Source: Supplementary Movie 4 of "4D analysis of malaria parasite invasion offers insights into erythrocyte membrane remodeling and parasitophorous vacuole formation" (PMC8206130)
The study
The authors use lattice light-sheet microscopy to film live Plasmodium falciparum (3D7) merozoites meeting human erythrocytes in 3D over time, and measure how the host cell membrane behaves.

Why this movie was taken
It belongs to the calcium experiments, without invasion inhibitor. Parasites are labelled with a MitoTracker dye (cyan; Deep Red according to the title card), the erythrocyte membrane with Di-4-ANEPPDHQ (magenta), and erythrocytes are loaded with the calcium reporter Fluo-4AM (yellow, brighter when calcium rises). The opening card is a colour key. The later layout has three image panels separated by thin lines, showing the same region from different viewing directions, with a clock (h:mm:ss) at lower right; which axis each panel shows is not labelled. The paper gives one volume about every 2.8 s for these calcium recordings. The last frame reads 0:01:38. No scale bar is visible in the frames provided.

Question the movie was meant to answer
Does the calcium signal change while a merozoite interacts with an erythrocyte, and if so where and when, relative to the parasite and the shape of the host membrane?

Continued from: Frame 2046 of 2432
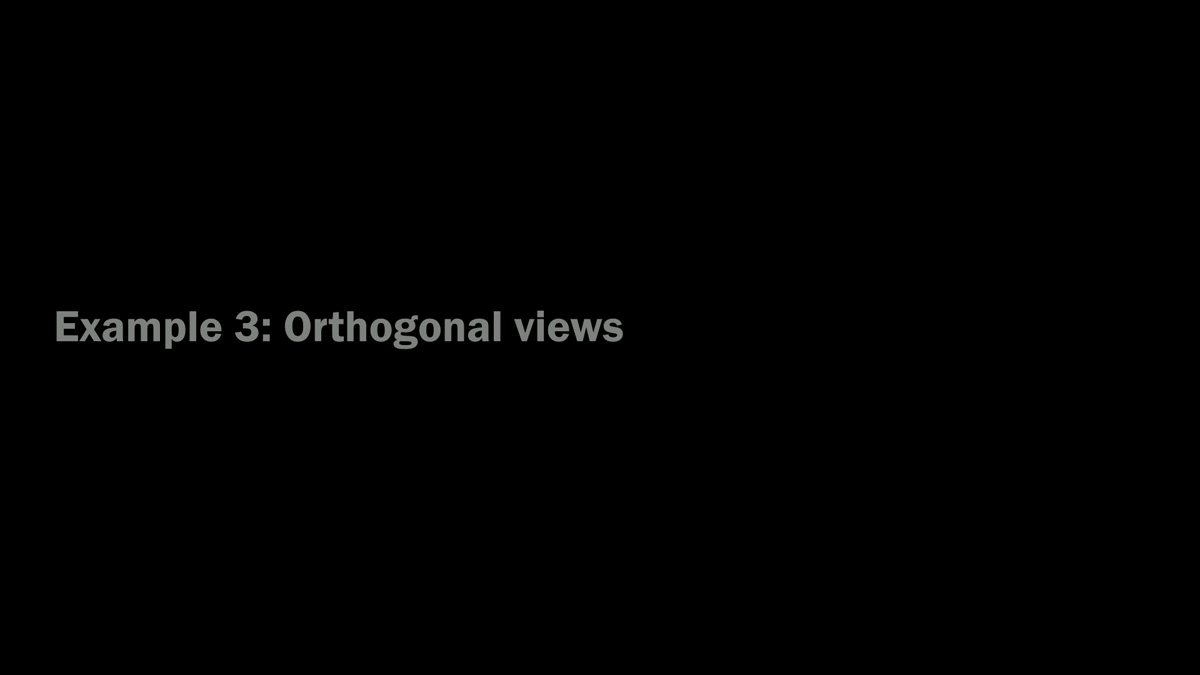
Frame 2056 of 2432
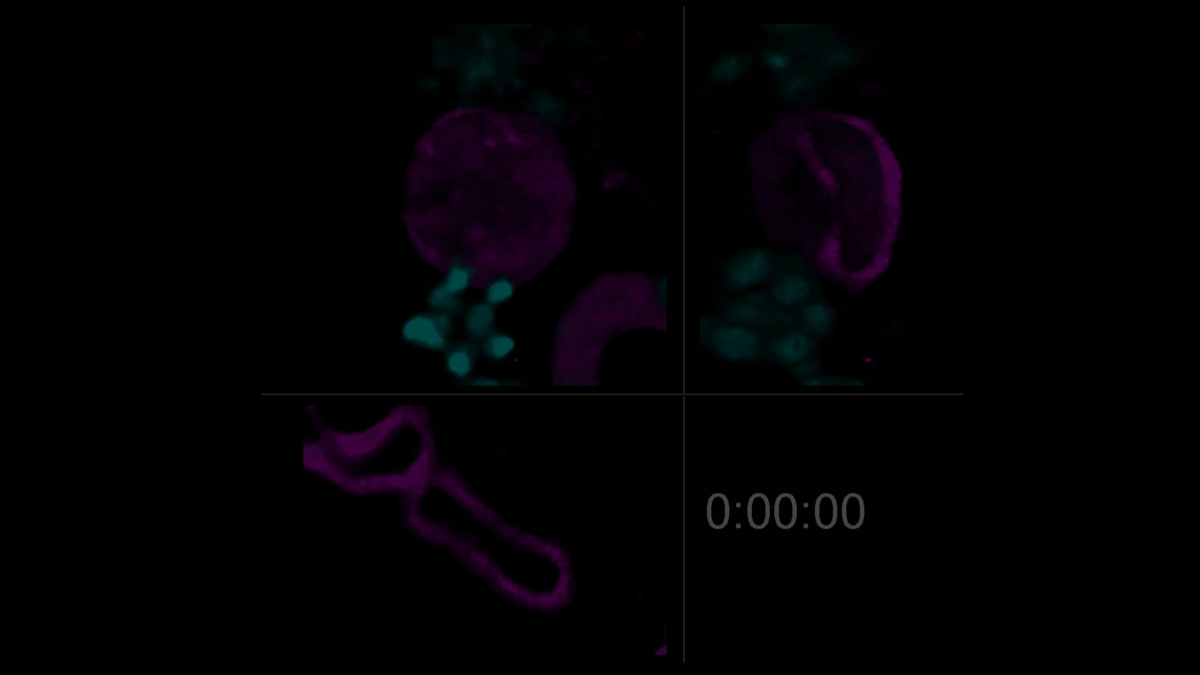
Example 3 opens at clock zero with a merozoite cluster already against a resting erythrocyte and no sign of invasion. About eight MitoTracker-marked bodies sit in a rosette at the host's edge, the arrangement expected of daughters in a mature or just-ruptured schizont. At least one reaches the host outline, though this does not yet show attachment or apical orientation. A second, fainter group lies on the host's opposite side.

The host looks round face-on. Another view shows two abutting cells with Di-4-ANEPPDHQ outlining unlabelled interiors, one flattened and one more strongly curved. This view contains no parasite signal, so it is probably a section that misses the cluster. The curvature there is broad and away from visible parasites, so it more likely reflects resting shape or contact between the cells than a merozoite-made pit.

No Fluo-4 spot is visible, consistent with low resting calcium, but the view is still fading in, so this is only a provisional baseline.

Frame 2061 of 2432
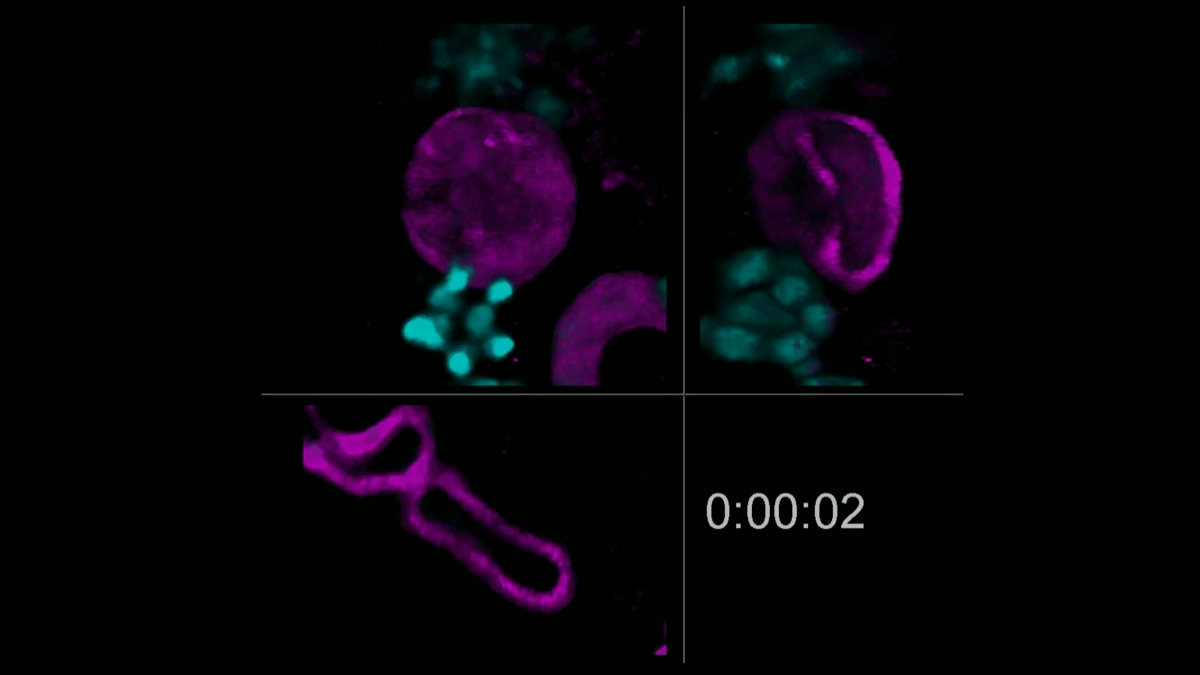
The merozoite cluster and its host have not been sampled again yet: although the clock now reads 0:02, this is the same volume as at clock zero, only brighter as the editing fade completes. The unchanged rosette therefore cannot show whether the merozoites are still held by residual schizont membrane or already loosening, and it should not be contrasted with the spreading seen in Example 1.

The brighter view does firm up the starting state. The cluster meets the same host edge in two viewing directions, which makes true closeness in depth more likely, though not yet apical attachment. The flattened profile in the third view spans the same width as the face-on host, so it is probably this erythrocyte cut across. Its two membrane faces run nearly parallel without a local pit, but this cut appears to miss the contact.

No Fluo-4 spot appears in host or parasite with the view fully displayed. MitoTracker-bright merozoites beside the host thus carry no visible calcium signal at this single time point, a usable baseline for any later rise.

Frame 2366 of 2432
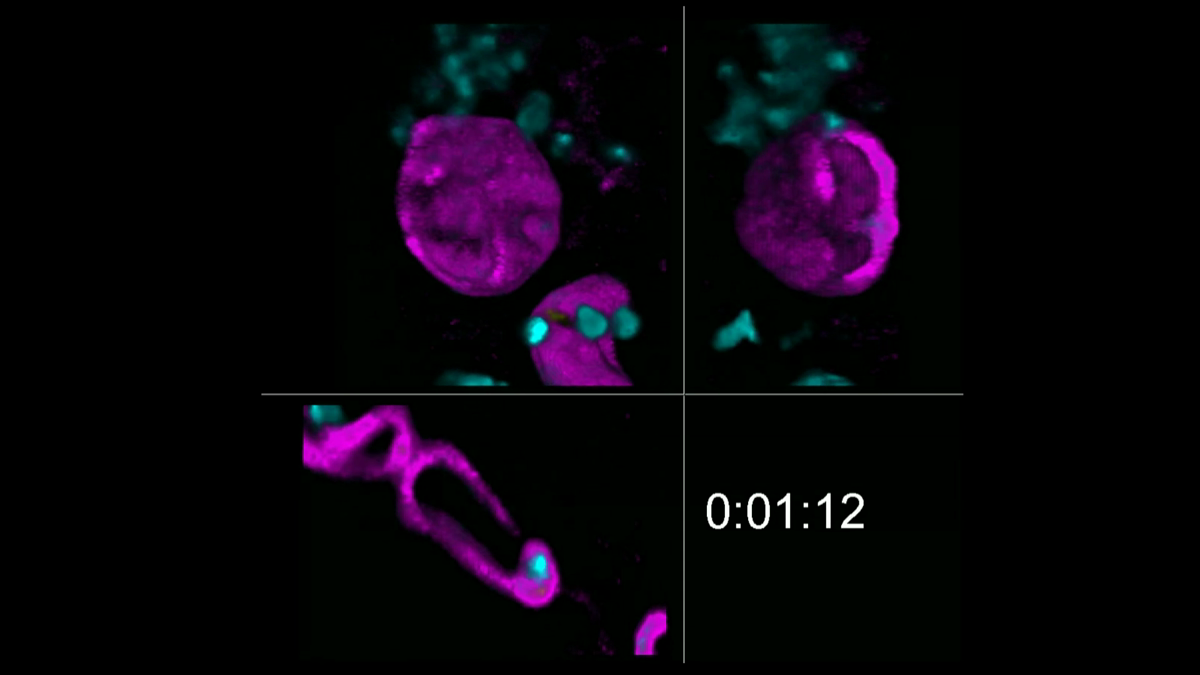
The merozoite drives through a full invasion sequence here, with calcium rising as a deep host fold gives way. The cluster is already loosening at 0:03 and dispersed by 0:14, supporting fresh egress, and several parasites settle on the neighbouring erythrocyte. At 0:38 one merozoite sits in a deep fold of its host's membrane, with only a faint Fluo-4 trace at its inner end. In the next volume, about 2.8 s later, the fold has opened out and the Fluo-4 spot is several times brighter. The clock is held at 0:40 across this step, so the two are not simultaneous. As in Example 2, calcium probably starts while the membrane is still indented and grows through recoil.

In cross-section, the spot lies at the host membrane on the parasite's inner side, while the host interior stays dark. This strengthens an apical or interface source. The spot persists at 0:43 and is absent from the section at 0:46. Host membrane rises around the parasite from about 0:50, and by 1:12 Di-4-ANEPPDHQ surrounds it at the host rim, probably the forming vacuole, though sealing is unproven. A weak Fluo-4 signal has by then reappeared beside the enclosed parasite.

The host looks slightly angular, perhaps early echinocytosis. The neighbour, notched beneath its merozoites, carries a dim Fluo-4 patch that comes and goes and is of uncertain origin.

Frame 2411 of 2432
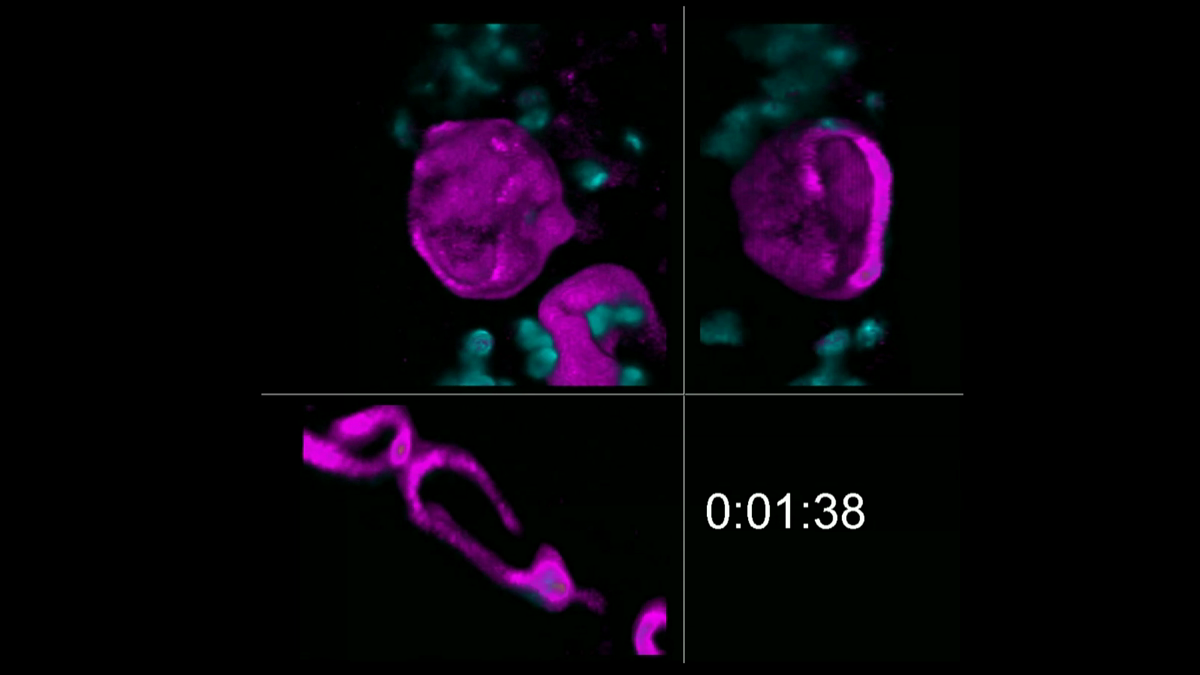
The host erythrocyte probably begins echinocytosis here, first where the parasite entered. About 40 s after calcium onset, its rim lifts beside the parasite, and by 1:38 this is a blunt point while the cell edge grows more angular. In section, a thin Di-4-ANEPPDHQ strand lengthens outward there, perhaps the spicule itself or a membrane tether left at the entry site. The delay matches Example 2, but the host is not yet covered in spicules.

Di-4-ANEPPDHQ still surrounds the parasite, consistent with a vacuole. MitoTracker's comings and goings in section probably reflect the parasite shifting through the plane.

A second Fluo-4 signal develops within this compartment, now on the parasite's outward side. It is not simply the first spot lingering: that one was absent by 0:46, while this one is weak at 1:12, peaks at 1:24 at about half the first spot's displayed brightness and flickers on to 1:38. It could be dye-filled cytosol trapped with the parasite, or parasite calcium, moving in and out of the section as the parasite turns; a fresh calcium rise is also possible. The host interior stays dark.

The neighbour's dim Fluo-4 patch was absent by 1:15 and does not return as its merozoites keep moving, so it gives no evidence of a second invasion.

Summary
Freshly released merozoites engage erythrocytes, and successful contacts pass through membrane indentation, a brief local calcium rise, apparent entry and delayed host spiculation. In Example 1, a merozoite folds the host rim at 0:06 to 0:08. A submicrometre Fluo-4 spot appears by 0:14 and is gone by 0:22. The parasite lies within the host outline by 0:28, joined by a Di-4-ANEPPDHQ patch by 0:44, probably vacuole membrane. Spicules form by 1:24 and remain at 3:04.

In Example 2, one erythrocyte takes in two merozoites, with calcium signals near 0:06 and 0:20. It spiculates from about 1:01, and the spicules shorten by 3:16.

In Example 3, a merozoite sits in a deep fold at 0:38 with only a trace of Fluo-4; one volume later the fold has opened and calcium is bright. Membrane surrounds the parasite by 1:12, and the entry site is pointed by 1:38.

From other work, RH5 binding to basigin precedes the calcium step and an AMA1–RON2 junction then anchors entry (PMC4344246). These molecules are not visible here.

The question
Yes: calcium signal rises locally at the merozoite's host-facing end, without a visible cell-wide host rise, in four contacts on three hosts. Location is well supported, most directly by Example 3's cross-section, although apical polarity is inferred, and parasite apex, interface and thin host cytosol remain unseparated.

Timing is close to the recoil but not strictly within it. In Example 2's second contact, Fluo-4 is already bright while the merozoite is still in its pit, and in Example 3 a trace is present in the fold; both signals continue as the membrane springs back. This fits other work placing onset near the end of deformation (PMC4344246). Sampling near 2.8 s prevents finer ordering. The calcium source is not tested here. The paper's R1 peptide movie shows a Fluo-4 spot and later echinocytosis with the merozoite still outside, so calcium does not ensure entry.

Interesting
Spiculation follows calcium by roughly 40–60 s, and in Example 3 begins where the parasite entered. Since the R1 movie shows it without entry, a trigger delivered at the contact, such as rhoptry discharge, is likelier than internalisation itself. I am fairly sure of the delay but unsure of the local origin, from one cell. Mapping curvature across many contacts, with host potassium channels blocked, would test the mechanism.

In Example 3, Fluo-4 signal disappears from the section by 0:46 and then reappears beside the enclosed parasite, peaking at 1:24. It could be trapped dye-filled host cytosol turning into the section, parasite calcium or a second rise. Confidence in the reappearance is moderate, in its cause low. A calcium-insensitive host dye and a parasite-encoded calcium sensor would distinguish them.

Merozoites linger against neighbouring erythrocytes without a sustained Fluo-4 spot or clear entry, even where one host is notched, and one neighbour carries a Fluo-4 speck from the start. Proximity, denting or a bright speck alone therefore does not mark invasion. The idle merozoites may be misoriented, spent or poorly matched to that host. Confidence is moderate. Apical markers, longer recordings and basigin-blocking antibodies would help.

